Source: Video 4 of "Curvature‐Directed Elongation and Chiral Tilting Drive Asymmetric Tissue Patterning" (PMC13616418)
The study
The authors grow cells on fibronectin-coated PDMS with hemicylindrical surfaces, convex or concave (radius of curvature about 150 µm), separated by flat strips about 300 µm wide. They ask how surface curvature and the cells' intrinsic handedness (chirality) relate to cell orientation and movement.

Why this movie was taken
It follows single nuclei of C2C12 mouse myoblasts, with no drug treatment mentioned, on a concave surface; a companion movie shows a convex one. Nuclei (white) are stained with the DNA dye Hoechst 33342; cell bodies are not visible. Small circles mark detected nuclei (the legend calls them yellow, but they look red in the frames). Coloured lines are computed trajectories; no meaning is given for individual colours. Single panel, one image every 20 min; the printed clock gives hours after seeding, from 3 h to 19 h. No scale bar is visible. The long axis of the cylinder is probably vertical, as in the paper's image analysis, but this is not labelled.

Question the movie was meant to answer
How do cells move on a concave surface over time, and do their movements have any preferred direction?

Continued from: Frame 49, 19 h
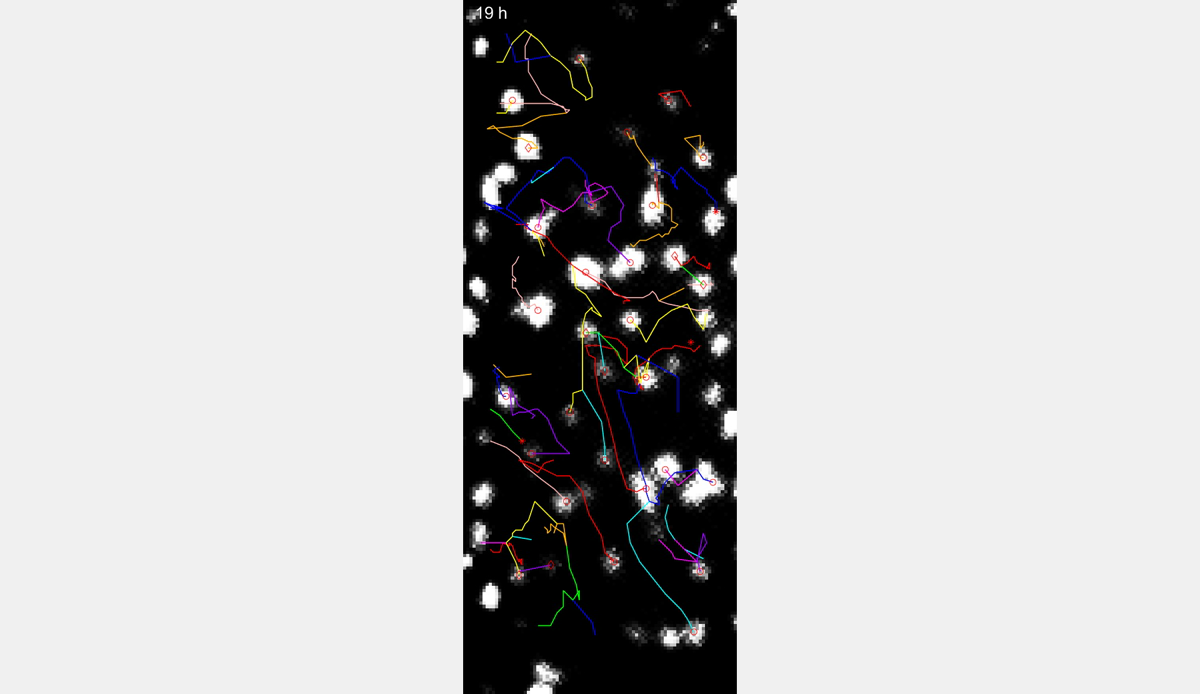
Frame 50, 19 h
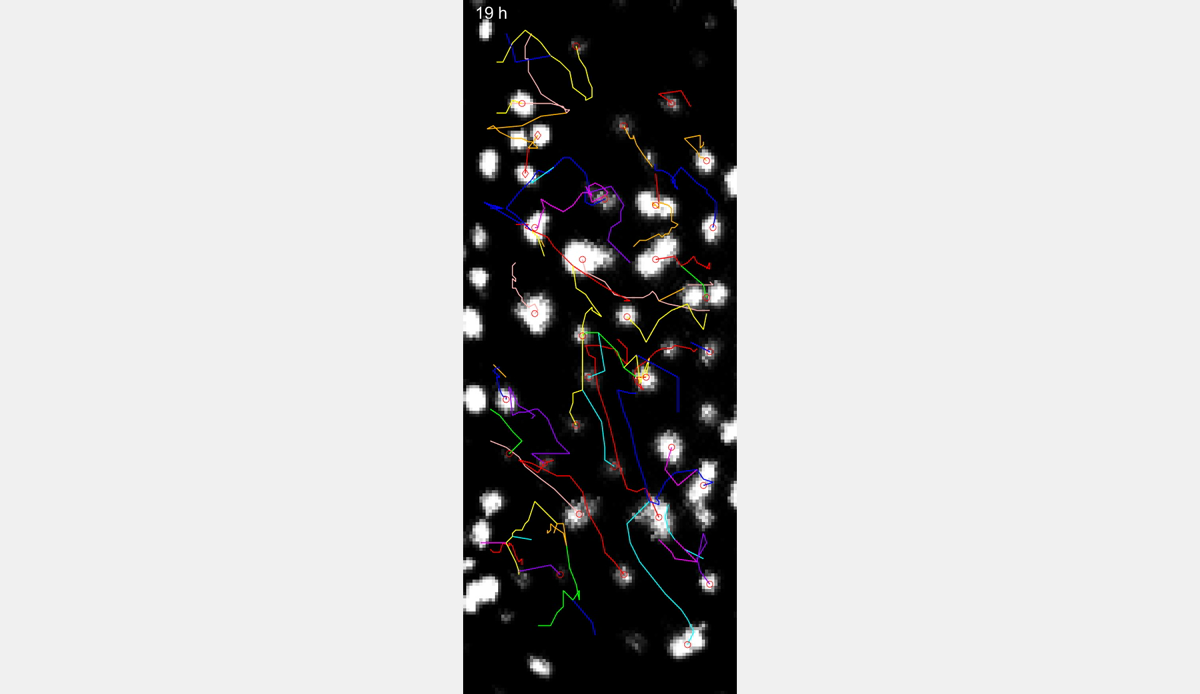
The lower-trough myoblasts again share the oblique heading. At least five, on both sides of the midline, advance by similar steps toward the same side and trough end, while upper cells more often retreat along the same slant, so the field as a whole stays two-way. Several central nuclei barely move, so drift cannot explain this. Opposing motion still favours a tilted body axis with persistent polarity, without separating chiral actin from neighbour alignment.

Contacts keep reshuffling among the bright upper cells. The midline pair breaks up as a right-half cell moves inward, leaving two new clumps, probably by regrouping. In the upper left, one bright nucleus seems replaced by two smaller ones lying across the trough, a possible division, although nearby cells also move. An upper-right mass turns from lengthwise to crosswise and becomes bilobed; division and overlap both fit.

The right-wall group loosens along the trough, one former neighbour leaving toward the opposite end. No fusion is evident.

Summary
C2C12 myoblasts crawl by gripping fibronectin through integrins, pushing with actin and pulling with actomyosin. Their nuclei trace the path of the unseen cell bodies. At 3 h a few dozen mostly round nuclei lay scattered in the trough. By 5 h movement ran somewhat more across than along it, with clear outward dispersal only in the right half; by 8 h left-half cells climbed outward along parallel slants. Probable divisions began at about 5–6 h and recurred to the end, with varied axes, adding cells and contacts. A slant common to both halves, from upper left to lower right as displayed, appeared briefly near 10 h, returned from about 12 h, faded at times, and was strongest from 17 to 19 h. One direction along it was favoured at 12–13, 15 and 18 h; otherwise traffic was largely two-way, suggesting bodies aligned along a slanted axis with persistent front-rear polarity. Contacts were mostly transient, and no fusion was demonstrated.

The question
Yes for an axis, only partly for a direction. Over the last hours the paths share an axis about 30° off the presumed long axis, alike in both halves. Stationary and opposing cells argue against drift. The companion movies support the tilt but come from other fields. In the concave phase-contrast movie, cell bodies on the floor lie nearly crosswise at about 9 h, then turn to about 35° from crosswise at 15 h and 45° at 19 h, leaning the same way as these tracks. On convex surfaces both tracks and bodies lean the opposite way, closer to the long axis. Curvature therefore probably changes the axis that cells follow. Chirality could skew it, but neighbour alignment could contribute; few fields, incorrect track links and no chirality perturbation prevent a clear answer about cause.

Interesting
First, opposite leans on concave and convex surfaces need not mean opposite handedness. If cells start crosswise in a trough and lengthwise on a ridge, one clockwise skew would give both leans; C2C12 cells on flat rectangles tilt clockwise from the long axis (PMC12677580), and airway smooth muscle cells lie crosswise on concave cylinders (PMC8505749). The flat strips also lean, one way beside convex and the other beside concave surfaces, so neighbouring regions matter too. Confidence is moderate for the leans and low for the cause, because the viewing side is not stated. Perturbing actin to reverse chirality on both surfaces would test it.

Second, the cells speed up: the median step rises about 2.5-fold, from roughly a fifth to half a nuclear diameter per 20 min, also among well-separated nuclei. Cells may polarise more firmly as they settle, or release from contact may drive them. The convex tracks also quicken, so concavity is not required. Nuclear brightness hardly predicts speed. Confidence is moderate for the rise and low for its cause. Varying seeding density and imaging protrusions would help.

Third, touching cells often passed, pivoted or parted, as at 8 h and from 12 to 18 h, rather than halting together. Contacts may be weakly adhesive and leave polarity largely intact. Confidence is moderate for transience and low for mechanism. Imaging membranes and cadherin, with cadherin knockdown, would test this.

